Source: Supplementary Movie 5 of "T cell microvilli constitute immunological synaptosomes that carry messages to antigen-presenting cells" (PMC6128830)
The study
The authors ask what the microvilli, the thin finger-like projections on the T cell surface, do when T cells are activated. They follow them by electron and fluorescence microscopy on antibody-coated glass, on lipid bilayers and on antigen-presenting cells.

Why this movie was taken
It shows live T cells with real antigen-presenting cells rather than an artificial surface. CD4+ T blasts from wild-type mice carry V5G (green), the membrane protein Vstm5 fused to GFP, used as a probe for microvilli. Mouse dendritic cells (red, a dye filling the cell; CMRA according to the movie legend) were loaded with the superantigen SEB, which stimulates T cells. The cells were together for about 10 min before filming. Single merged view, confocal microscope; the legend states one image every 24 s for 60 min, but the clock printed in minutes should be used. No scale bar is visible in the first or last frame. Arrows and words on the frames were added by the authors.

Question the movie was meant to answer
How do the T cell surface and its microvilli behave while T cells contact and move over dendritic cells?

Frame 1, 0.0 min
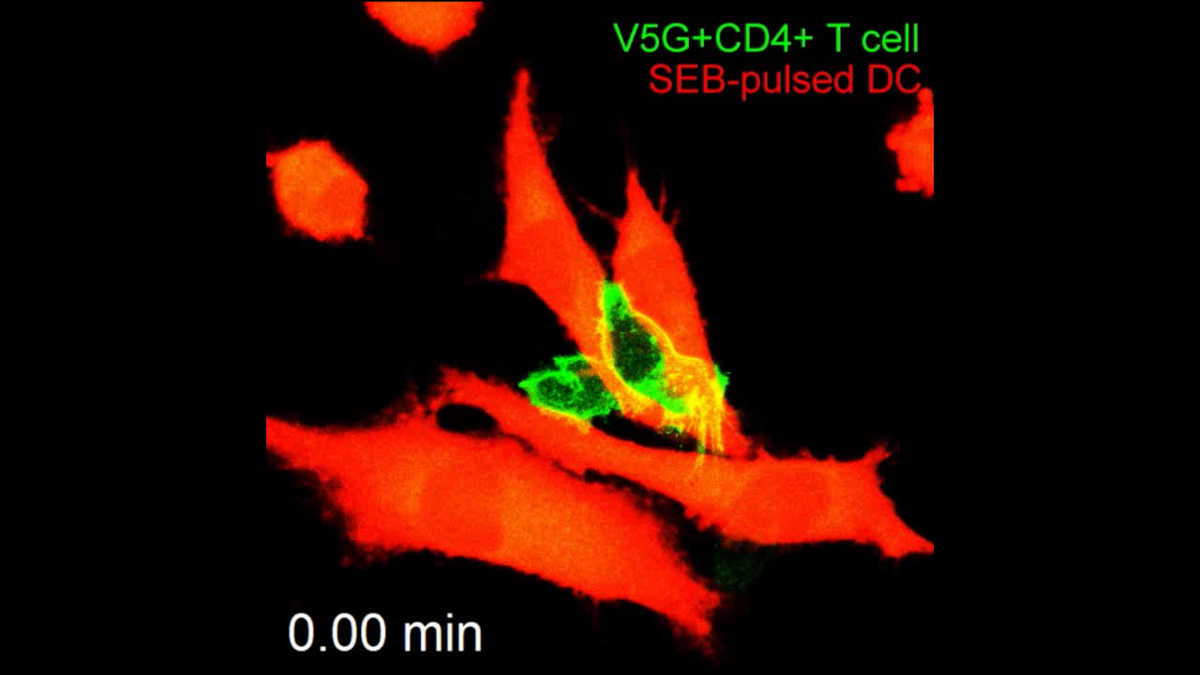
CD4+ T cells are meeting dendritic cells that present the superantigen SEB. SEB clamps MHC class II on the dendritic cell to T cell receptors carrying suitable Vβ chains, bypassing peptide specificity. In other work, actin-supported microvilli, roughly 100 nm wide, probe the partner surface and concentrate receptors at their tips. A T cell that receives a strong signal often stops and builds a synapse, though it can also keep crawling. The movie asks what becomes of these projections during contact and movement. V5G marks T cell membrane, while the cytoplasmic dye outlines whole dendritic cells.

After about 10 min together, the T cells are already engaged. One is wedged between two elongated dendritic cells, its V5G-rich membrane following their edges around a dim interior, so it has polarised and moulded itself to the gap. At one end, V5G spreads over a dendritic cell and splits into fine, roughly parallel strands reaching toward the neighbouring dendritic cell. These could be exploring microvilli or membrane drawn out behind a moving cell; one frame gives no direction. A second ruffled, V5G-outlined body lies on the far side of the left partner, against two dendritic cells. V5G also covers the strip of dendritic cell between the two bodies, so they may be two T cells or one cell squeezed over or under its partner. Signal overlap suggests close apposition, but in a single optical plane it cannot prove membrane contact, and V5G does not report receptor signalling.

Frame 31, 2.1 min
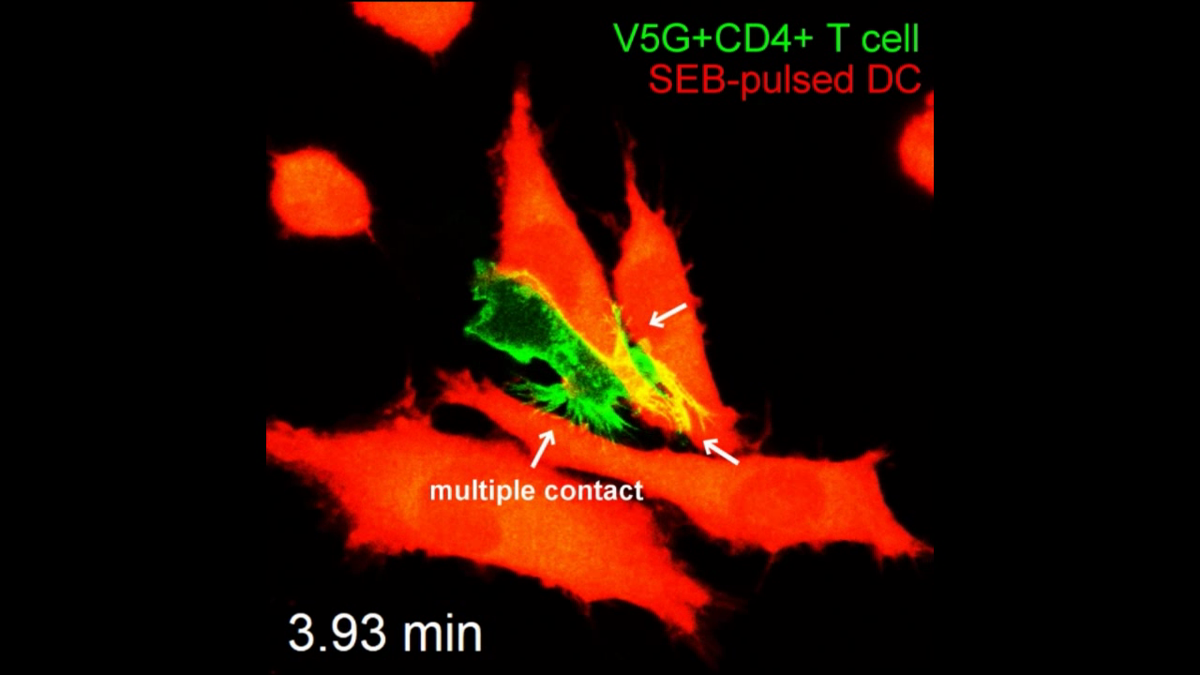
The T cell is crawling out of the gap while staying attached to several dendritic cells. Over 3.9 min, its body in the gap shrinks to a sliver while the V5G-outlined body on the other side of the left dendritic cell enlarges, and V5G spans the dendritic cell between them. The two bodies are therefore probably one cell squeezing over or under that partner, though one optical plane cannot prove continuity.

By about 2 min the growing body has spread broadly on the lower dendritic cell. It then sends a lobe up the left one, shifts its bulk there by 3.1 min, and leads with a broad, ruffled front. As the margin withdraws from the lower cell, a fringe of fine V5G-rich processes appears, many reaching that cell; the authors mark "multiple contact". The strands in the gap also persist, favouring trailing, anchored membrane over exploratory growth there. Probably receptors or integrins hold the tips while actomyosin pulls the body away. SEB has not arrested this cell.

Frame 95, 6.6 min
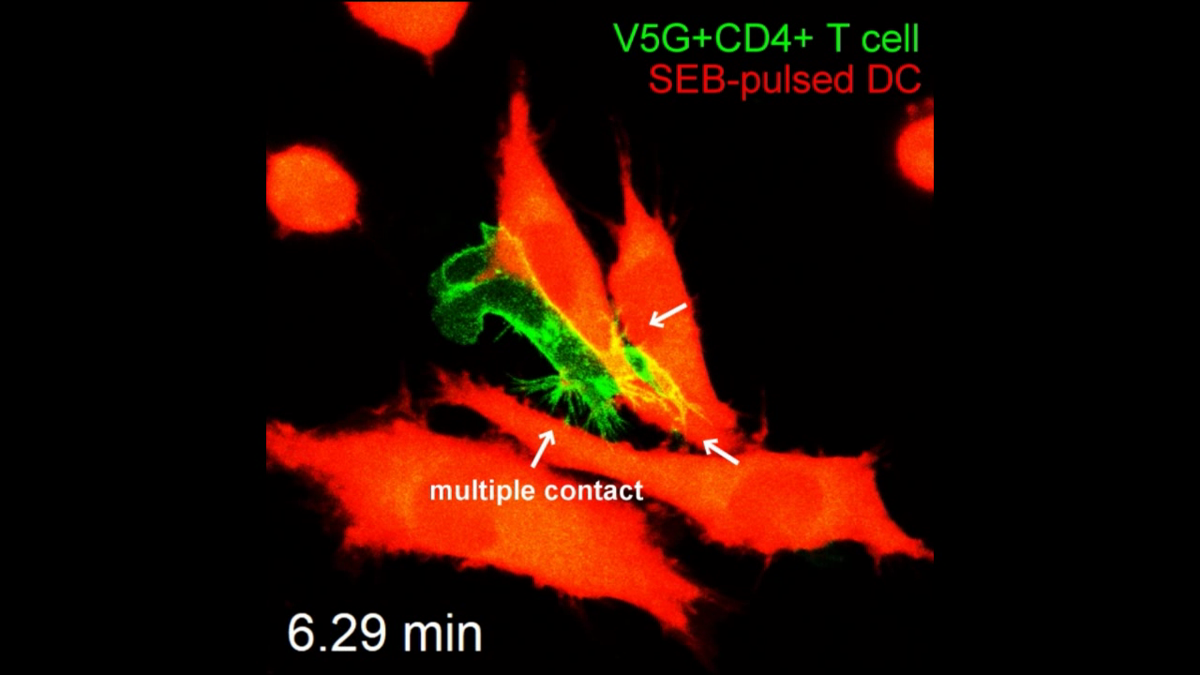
The T cell keeps pulling forward along the left dendritic cell while its rear stays tethered. Between 3.93 and 6.29 min the clustered processes facing the lower dendritic cell thin and separate, yet most of their tips hardly move. Fixed tips with a lengthening, narrowing body fit anchored membrane under tension better than fresh probing. The strands across the left dendritic cell also become sparser and more distinct as the remnant in the gap shrinks, so the cell is probably still drawing membrane out of the gap.

The front remodels faster than the rear. By 4.72 min its broad ruffle has given way to a rounded end, with a thin new sheet higher on the dendritic cell's flank; by 6.29 min it has become two lobes curling outward, partly around a wedge of dendritic cell cytoplasm. Shifting actin-driven protrusion probably underlies this search for footing. Whether any tethers have detached and been left behind is not yet visible.

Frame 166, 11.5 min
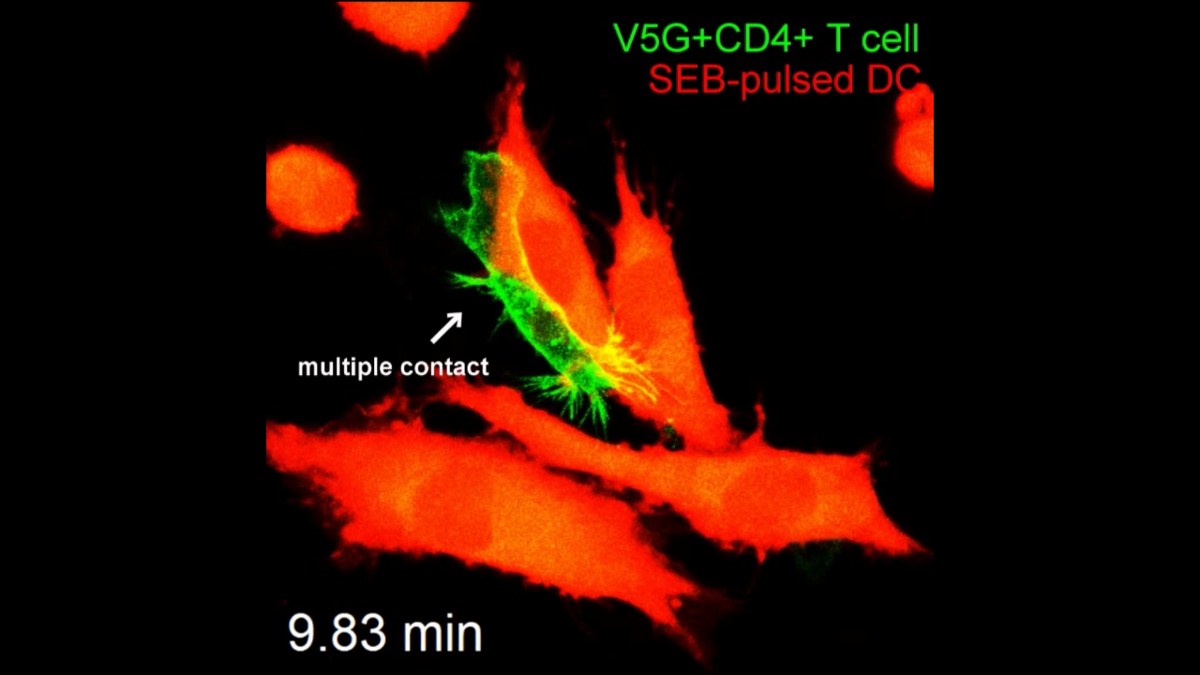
The T cell has finished drawing its body out of the gap and is advancing up the left dendritic cell, still tethered behind. The V5G remnant in the gap shrinks by 7.86 min and is gone by 9.43, leaving shorter strands. One of them has a visible ending: until 8.65 min it runs to the dendritic cell margin, beside V5G specks that were already there; by 9.04 it has pulled back, and a small V5G spot remains at its former end through 9.83. That is the first direct sign of a tether letting go and leaving membrane, though the origin of the older specks is unclear.

The rear is not simply passive. At 6.68 to 7.07 min a lobe spreads among the processes facing the lower dendritic cell and reaches it, then collapses by 7.47 into a thicker bundle. So some protrusion, probably actin-driven, can still push out along the tethers. The processes persist, but some now stop short of that cell.

At the front, the outward lobe withdraws by 7.86 min while a sheet spreads along the dendritic cell, extending into two points by 9.43; the outer one collapses into a spiky ruffle by 9.83. A new tuft of processes sits where the 7.86 min outer margin had been, and the authors mark "multiple contact". No dendritic cell is visible at its tips, so these are probably retraction fibres gripping the substrate. A short dendritic cell spur lies at the tuft's base, however, so this does not show that tethering needs no SEB.

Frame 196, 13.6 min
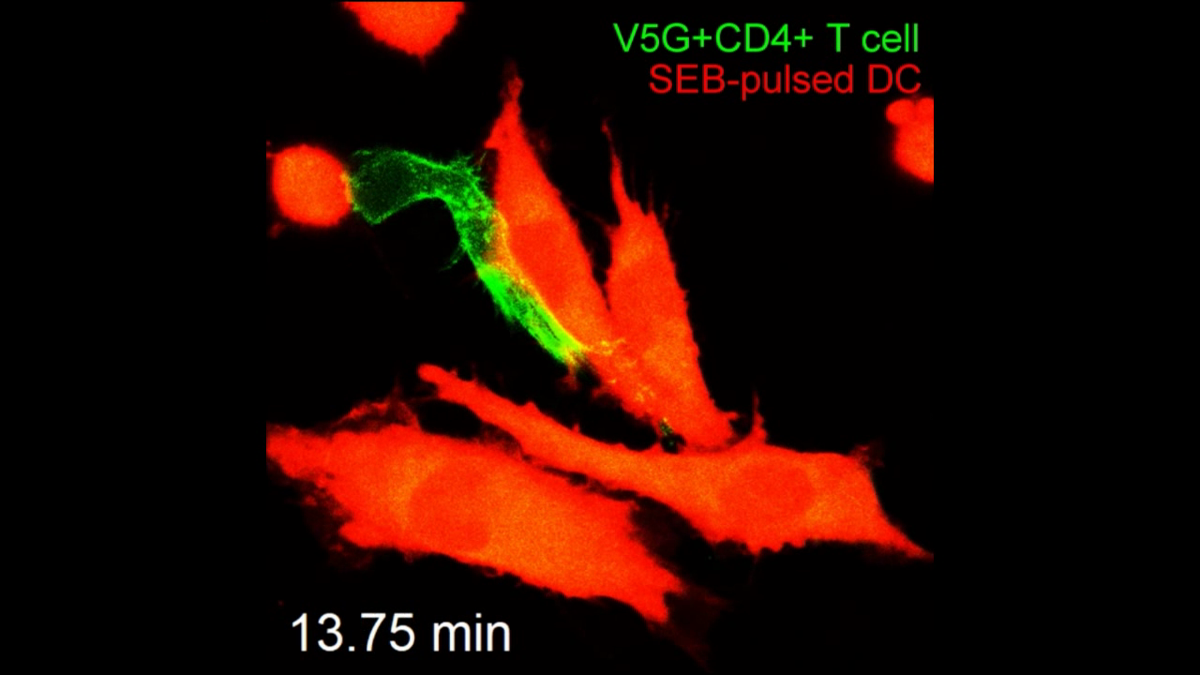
The T cell is turning off the left dendritic cell, reaching a new rounded partner while its rear lets go. Its front first widens into a two-pointed sheet (11.00 min), then rounds up and crosses the cell-free space, probably driven by actin polymerisation. A narrow tip touches the partner at 12.97 min, draws back slightly at 13.36, and by 13.75 has returned as a flat face, so adhesion took a second attempt. Whether a synapse is forming cannot be told.

The rear shortens as the front extends, probably through actomyosin contraction. Its processes toward the lower dendritic cell shrink by 11.79 min and are nearly gone by 13.75, and the side tuft shrinks to a wisp. V5G brightens there in lengthwise streaks, suggesting folded, compacted membrane.

The strands lying where the left dendritic cell meets its neighbour are still continuous at about 11.0 min, but by 11.40 to 11.79 only V5G spots remain along their far stretches, beyond the withdrawing tail, and they stay there through 13.75. This is good evidence that several tethers snap within a minute and leave T cell membrane behind, although hair-thin or out-of-plane links could remain.

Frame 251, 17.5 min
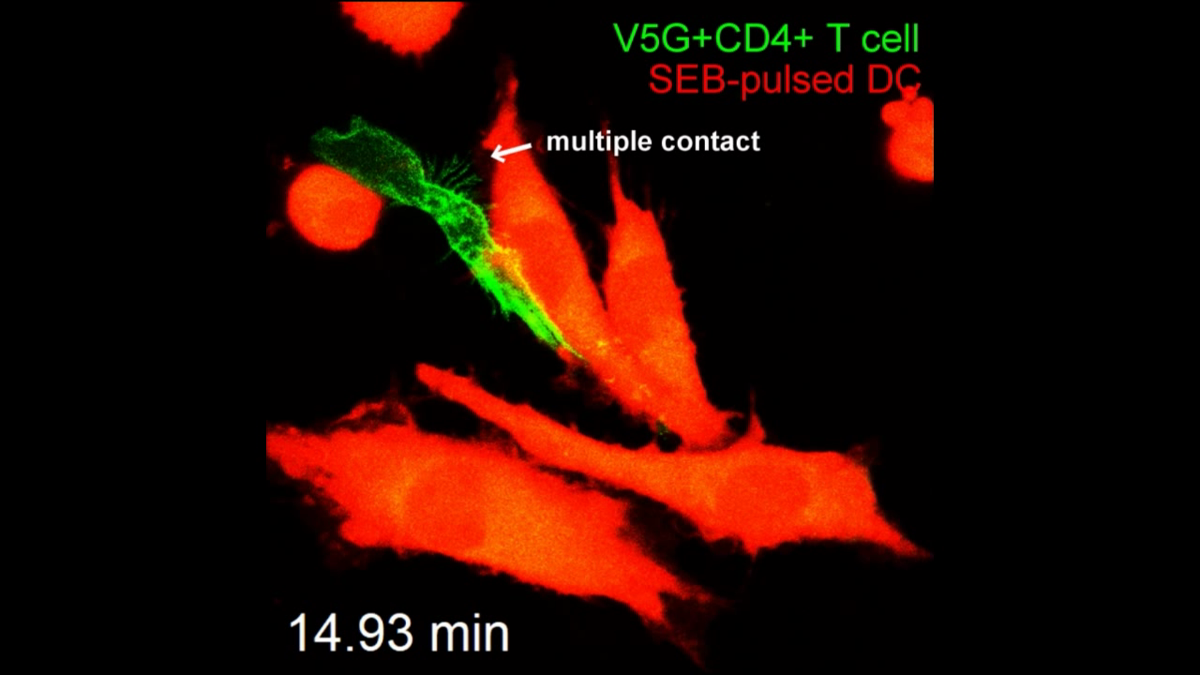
The T cell is using its new partner as a foothold and crawling along it rather than stopping. In about 1.2 min its front slides from the near side of the round dendritic cell along its flank, while that cell shifts the opposite way, back toward the T cell's rear, by roughly a third of its own diameter. This suggests that adhesion, probably through integrins coupled to flowing actin, transmits traction between them. The sliding contact argues against a stable, arrested synapse so far.

Behind the front, the T cell narrows into a waist, and by 14.54 min a fringe of fine V5G-rich processes points toward the left dendritic cell, which the authors mark "multiple contact". The processes occupy space the cell body filled at 13.75 min, so most are probably membrane left stretched as the margin withdrew, rather than new probes. The nearest tips reach a thin, dye-poor veil along that cell's flank, while others end in open space, where one plane may miss their attachments. The rear tapers to a point and its strand across the left dendritic cell recedes, while scattered V5G spots remain behind.

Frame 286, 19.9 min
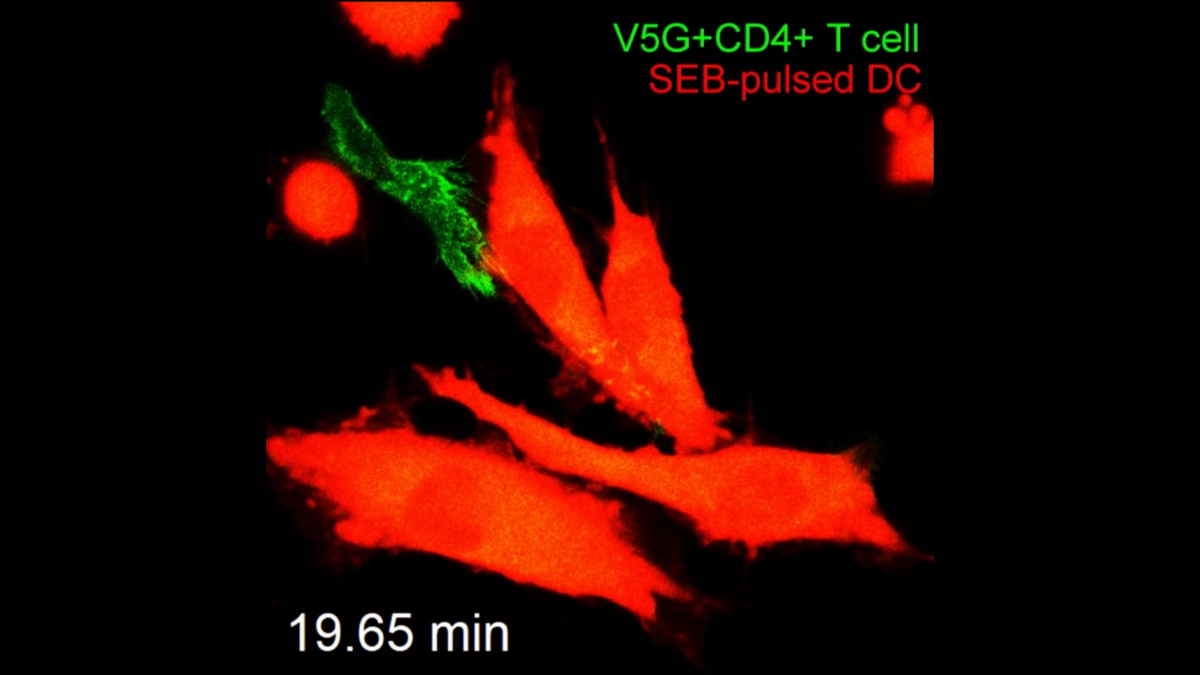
The T cell is giving up its new foothold: after less than five minutes against the round dendritic cell it turns away and detaches, so SEB has not produced a lasting synapse there. The front flattens along that partner at 15.72 min, then swings into open space by 16.50. It stays joined only at its base until about 17.3, a slight gap shows from 17.7 and is clear by 18.47, and the ruffled end narrows into a finger by 19.65. The round cell is pushed further from the rising front until 16.50, then springs back between 16.9 and 17.3, just as the hold fails, which again points to force across the contact. Actin protrusion has probably shifted to a side without adhesion.

The rear catches up, probably through actomyosin contraction. Its tail splits into parallel strands, then shortens to a blunt, V5G-rich stump still linked to the left dendritic cell. Much of this tail withdraws without a clear V5G trail, but the older spots persist, strengthening the case for deposited membrane.

The side fringe gathers into tufts whose tips move little, some of them at the edge of the left dendritic cell's thin veil.

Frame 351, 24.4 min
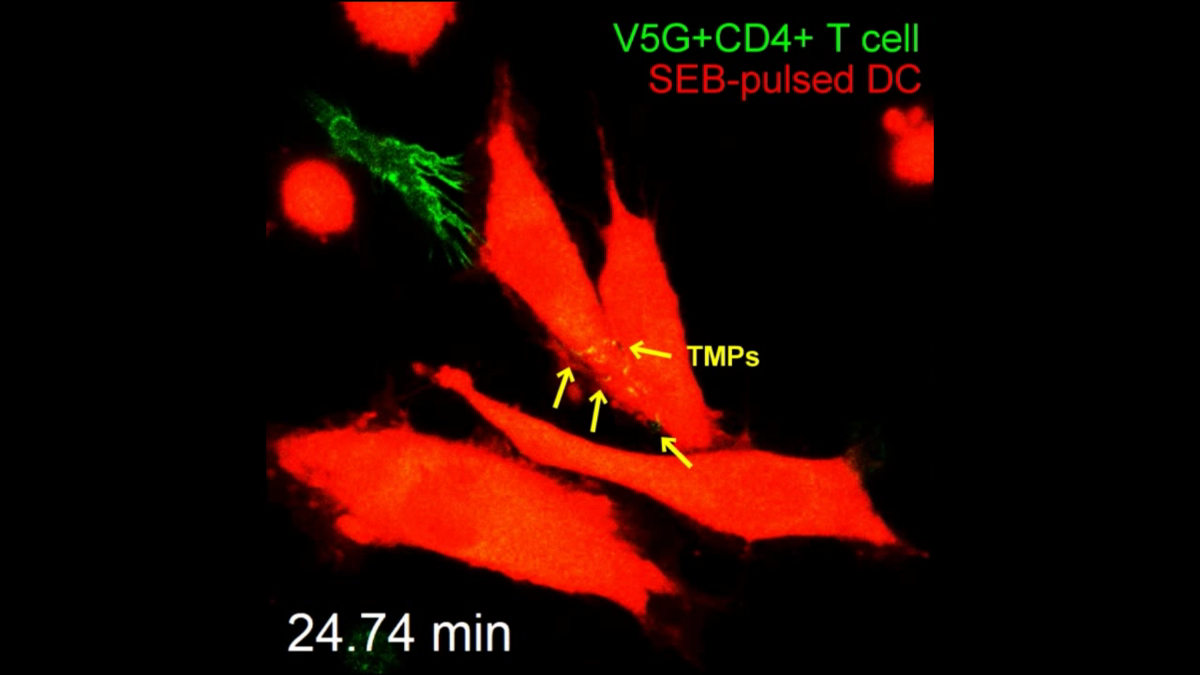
The T cell is stalling while membrane it left on the dendritic cells stays behind. Its front spreads into broad lobes between about 20.4 and 22 min, partly beyond the edge of the view, then shrinks to a knob and a faint fringe by 24.74 without lasting advance, so protrusion is probably failing to gain adhesion. Meanwhile the body swings back against the round dendritic cell: V5G overlaps its rim at 21.99 min after more than four minutes apart, then a gap reopens by 22.8. Release from that partner was therefore not final, but the second contact is just as brief.

The rear still contracts: the blunt tail frays and withdraws, and membrane between the side processes retreats, leaving longer, separate strands. Their ends shift less than the body, again favouring drawn-out tethers over new growth. The overlap with the left dendritic cell's flank, strong near 22.4 min, is faint by 24.74, so its hold there is weakening.

The V5G spots have now lasted about 13 min with the T cell body well away, strongly supporting deposition. The authors mark them "TMPs", T cell microvilli particles, which their other work reports to carry T cell receptors [PMC6682677]. This movie shows neither the spots' receptor content nor whether they have been internalised. The clock holds at 24.74 min during labelling, so the final stillness is not arrest.

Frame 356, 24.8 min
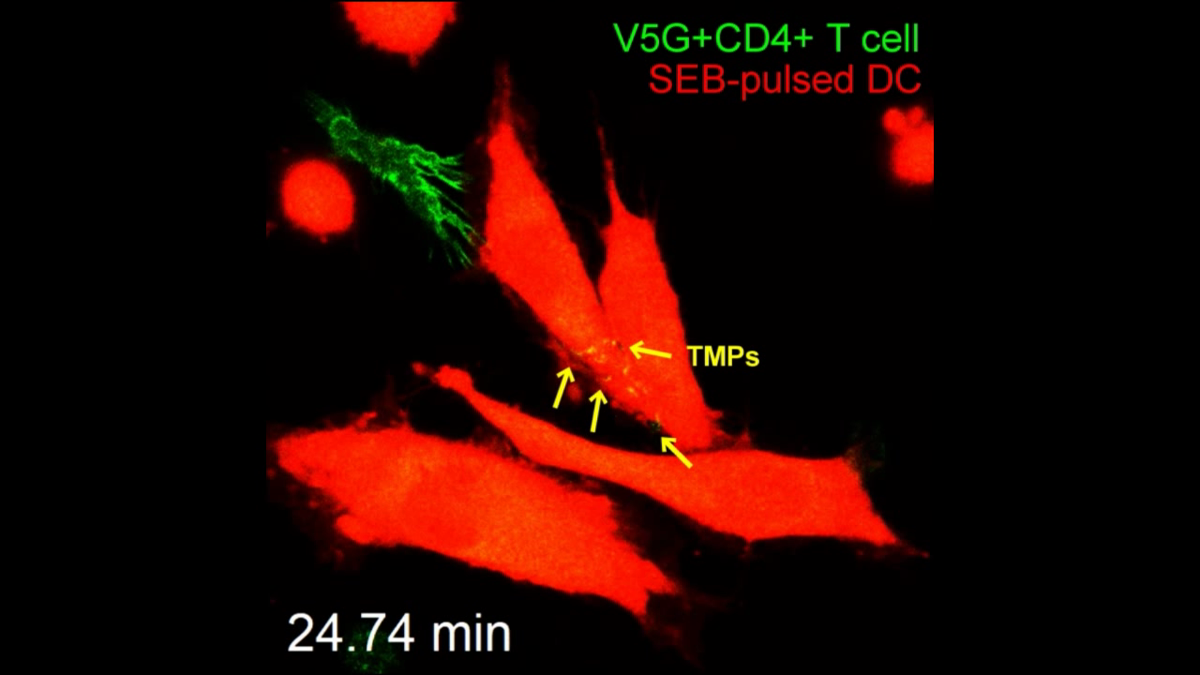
No biological time passes here: the clock still reads 24.74 min and both T cell and dendritic cells are unchanged, because the authors are holding one image to label it. The stillness therefore says nothing about whether the T cell has stopped or its deposits are stable.

The held image does show where the T cell membrane ended up. The V5G spots cluster low down, where the left dendritic cell converges with its elongated neighbour and the strands crossed earlier, and one fainter patch sits at the margin there. The T cell's remaining rear processes end well away, at the left dendritic cell's upper flank, with no visible V5G link between them. That separation fits membrane torn off at old contact sites, though very thin or out-of-plane links could be missed. Two of the marked sites along the margin show little clear V5G, so I would rest the case on the brighter spots.

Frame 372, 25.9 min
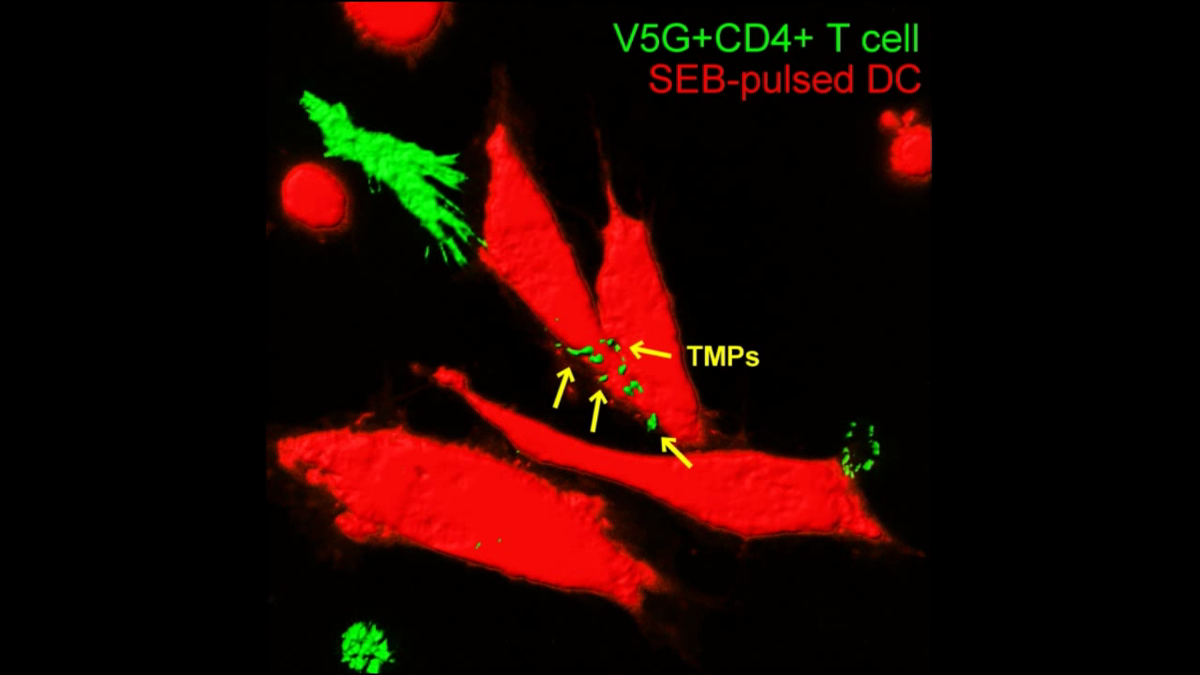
The T cell and dendritic cells appear to be at the same moment, redrawn as shaded surfaces. Their outlines match the 24.74 min image and no clock is shown, so the T cell's solid look is not sudden membrane growth or a rise in V5G.

The redrawing does clarify where T cell membrane remains. Separate V5G particles lie over the converging lower ends of the two elongated dendritic cells and along their margin, well away from the T cell's body, with no drawn link. V5G now shows near all the marked sites, so my doubt about two of them was partly a matter of faint signal. This fits torn tethers leaving several pieces at old contact sites, but thresholding can erase thin links and exaggerate particle size, and the view cannot settle whether pieces sit on the surface or inside.

At least one rear process still meets the left dendritic cell's upper flank, so that hold is not clearly lost. Two V5G patches elsewhere, faint before, are probably other T cells or fragments.

